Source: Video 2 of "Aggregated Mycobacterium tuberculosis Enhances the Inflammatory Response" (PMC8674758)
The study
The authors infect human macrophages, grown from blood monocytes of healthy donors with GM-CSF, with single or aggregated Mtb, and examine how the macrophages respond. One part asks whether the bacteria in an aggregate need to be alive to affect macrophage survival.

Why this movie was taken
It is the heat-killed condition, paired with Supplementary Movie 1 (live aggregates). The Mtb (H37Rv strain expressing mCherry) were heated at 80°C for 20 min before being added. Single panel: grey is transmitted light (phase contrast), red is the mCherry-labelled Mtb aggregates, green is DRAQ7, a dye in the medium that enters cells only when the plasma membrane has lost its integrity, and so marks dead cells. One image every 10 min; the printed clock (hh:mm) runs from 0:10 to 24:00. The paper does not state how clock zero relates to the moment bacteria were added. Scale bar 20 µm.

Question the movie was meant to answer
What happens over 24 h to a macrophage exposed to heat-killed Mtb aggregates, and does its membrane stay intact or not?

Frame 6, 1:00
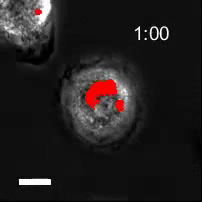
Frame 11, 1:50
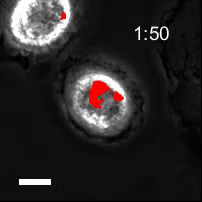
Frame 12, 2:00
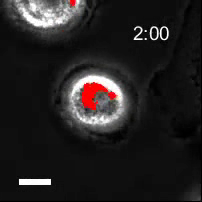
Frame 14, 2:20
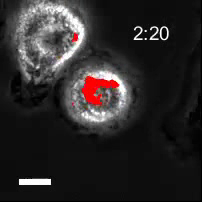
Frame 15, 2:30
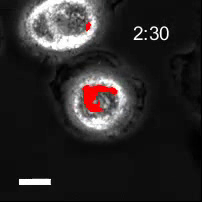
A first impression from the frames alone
The heat-killed load makes about one full one-way turn around the nucleus in roughly 15 h. The notes describe the circulation in segments. Across the sheets it looks like one continuous, one-handed motion, counterclockwise as displayed. The small clump lies to one side of the nucleus at 0:50, passes over the top by 2:40-3:10, the opposite side by 4:50-6:50 and underneath by 9:50-11:40, and is back near its starting side by 14:20-15:00. The piece under the nucleus at 3:30 returns there near 16:30, and the largest piece covers a similar arc. I estimate 25-30 degrees per hour. The direction holds through several domes and flattenings and several neighbour visits, so shape change alone is a poor explanation. In other cell types, round unpolarised cells show chiral actin swirling and dynein-driven nuclear rotation. A large inert cargo may be reporting a similar chiral flow in a human macrophage. This is inference: cluster identity is carried through merging and overlap, and one cell cannot establish a handedness.

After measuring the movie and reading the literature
Swallowed bacterial clumps circle one macrophage's nucleus
In one round human macrophage, clumps of swallowed dead tuberculosis bacteria travelled together around the nucleus in a single direction, slightly more than one full turn in about 16 hours; two other bacteria-carrying cells on film did not clearly do this, and the cause is untested.

Large phagocytosed loads normally come to rest beside the macrophage nucleus. In this heat-killed movie they reach it but do not rest. The first reader proposed one full one-way turn in about 15 h, possibly reporting a chiral flow.

Stated first: handedness and mechanism cannot be tested here, and the texture test for rotation of nucleus and outer cytoplasm was not decisive. Only 1 of 3 bacteria-carrying cells on film rotates.

The turn in that cell is real. Registering the red mask, without naming any cluster or choosing a centre, gives 400-420 degrees counterclockwise as displayed from 0:50 to 16:30, about 26 degrees per hour, at three lags; at 60 min spacing 86 of 89 steps go that way. Mirroring or time-reversing flips the sign, and random frame pairs average near zero with poorer match. The kymograph shows parallel bands, and the one clump tracked separately gained 198 degrees, close to the registration over the same interval. Viewing agrees, with uncertainty at the merge near 2:10-3:00 and the overlap in the tall dome near 15:20-17:50. The picture does not rotate, and the cell is nearly stationary in frames 51-116; earlier frames lack that second check.

Two corrections to the first reader: the speed falls from about 38 to 17-22 and finally about 8 degrees per hour with mixed sign, and the turn continues past one revolution, to about 490 degrees near 22 h, before stalling.

What turns is inferred. Order kept over hours favours rotation of the central cytoplasm over separate phagosome transport. The perinuclear texture leaned the same way at the shortest lag, but nuclear texture leaned against at that lag and outer cytoplasm showed no clear shift. The bright side of the cell followed the clusters only in the first hours.

Chirality is not shown: one direction in one cell, unstated orientation, and dynein- or polarity-driven rotation would look the same. The live-aggregate cell has no consistent turning but is elongated; a lightly loaded, often round neighbour keeps its dot on the same side from 1:30 to 3:30. Both speak against a general property.

The paper uses this movie for uptake and survival; no rotation was found in the passages read or Figure 4. The nearest paper opened shows isolated round Caco-2 cells turning nucleus and cytoplasm at about 50 degrees per hour through actomyosin. What is left as new is a single well-measured example in a macrophage.

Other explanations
1. Non-chiral spontaneous rotation (dynein pulling on an off-centre microtubule array, or a rotating polarity axis): cannot be excluded, about 50%, the larger part of the 70% above. Bright side of the body advanced with the clusters in frames 5-40 (resultant 0.74 co-rotating, 0.10 for opposite rotation) but not in 41-99 (0.35 versus 0.48).
2. Whole cell spinning on the dish: possible, counted within the 70%; the outer ring (30-40 px) showed no clear rotation, which leans against it.
3. Phagosomes moved along microtubules around a still nucleus and still outer cytoplasm: about 18%. For: cluster spacing and shape change, a piece splits off at frames 18-19, outer texture does not show rotation. Against: clusters of very different size keep their order for hours.
4. Cell crawling in a circle, carrying its contents round: about 6%. Against: only several-pixel movement relative to the dish spot in frames 51-116. Not measured for frames 1-50, when about half of the turn occurred.
5. Shape change, doming or identity swap: about 5%. Against: identity-free registration is one-signed over 400 deg and the kymograph bands are continuous.
6. Crop or registration artefact rotating the picture: about 1%. Neighbours and dish spot do not rotate.

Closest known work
Nearest, PMC12387757 (opened at keyword passages): isolated, round, non-migrating Caco-2 cells turn nucleus and cytoplasm together, all clockwise from the dorsal side, about 50 deg/h for more than 8 h, with actin and myosin II responsible; circulating debris also seen, about 190-400 deg/h. Same: round cell, one-way turning for hours, same order of speed. Differs: epithelial line, many cells and perturbations, versus one primary macrophage. It cites human fibroblasts (HFF) turning counterclockwise. LEFT AS NEW: one example of perinuclear phagocytosed clumps circling in a primary human macrophage, for more than one turn; no new mechanism.
PMC5719076 (opened at keywords): large phagosomes in macrophages move persistently to the nucleus, with a larger role of dynein; no circulation in the passages returned.
PMC5319838 (opened at keywords): same type of Mtb-macrophage time-lapse; uses cessation of internal movement as a death sign; no rotation in the passages returned.
PMC6432717 (not opened, abstract): chiral actin swirling in fibroblasts on round islands.
PMC9512794 (not opened, abstract): translational and rotational dynamics of single phagosomes, not reported there as orbits.
Ten searches found no phagocytosed cargo orbiting the nucleus in a macrophage; they cover titles and abstracts of open papers only, and several returned mostly unrelated papers.

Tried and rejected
Grey-texture rotation in 4 rings: passes a synthetic control, but real frames decorrelate within 10 min; not decisive, and nucleus at 10 min leaned the wrong way. A first version was also inconclusive: cytoplasm peak 0 deg, nucleus peak -24 deg on a flat curve. Bright-side co-rotation of 0.80 rejected as circular because the centre came from the red mask; with the body centre the whole-period value is 0.49 and only the early part holds. Cell area versus turning rate: correlation -0.33, both trend with time, not used. First registration run returned no output. Not done: separate tracks of all three clusters, and a dish-spot test for frames 1-50.

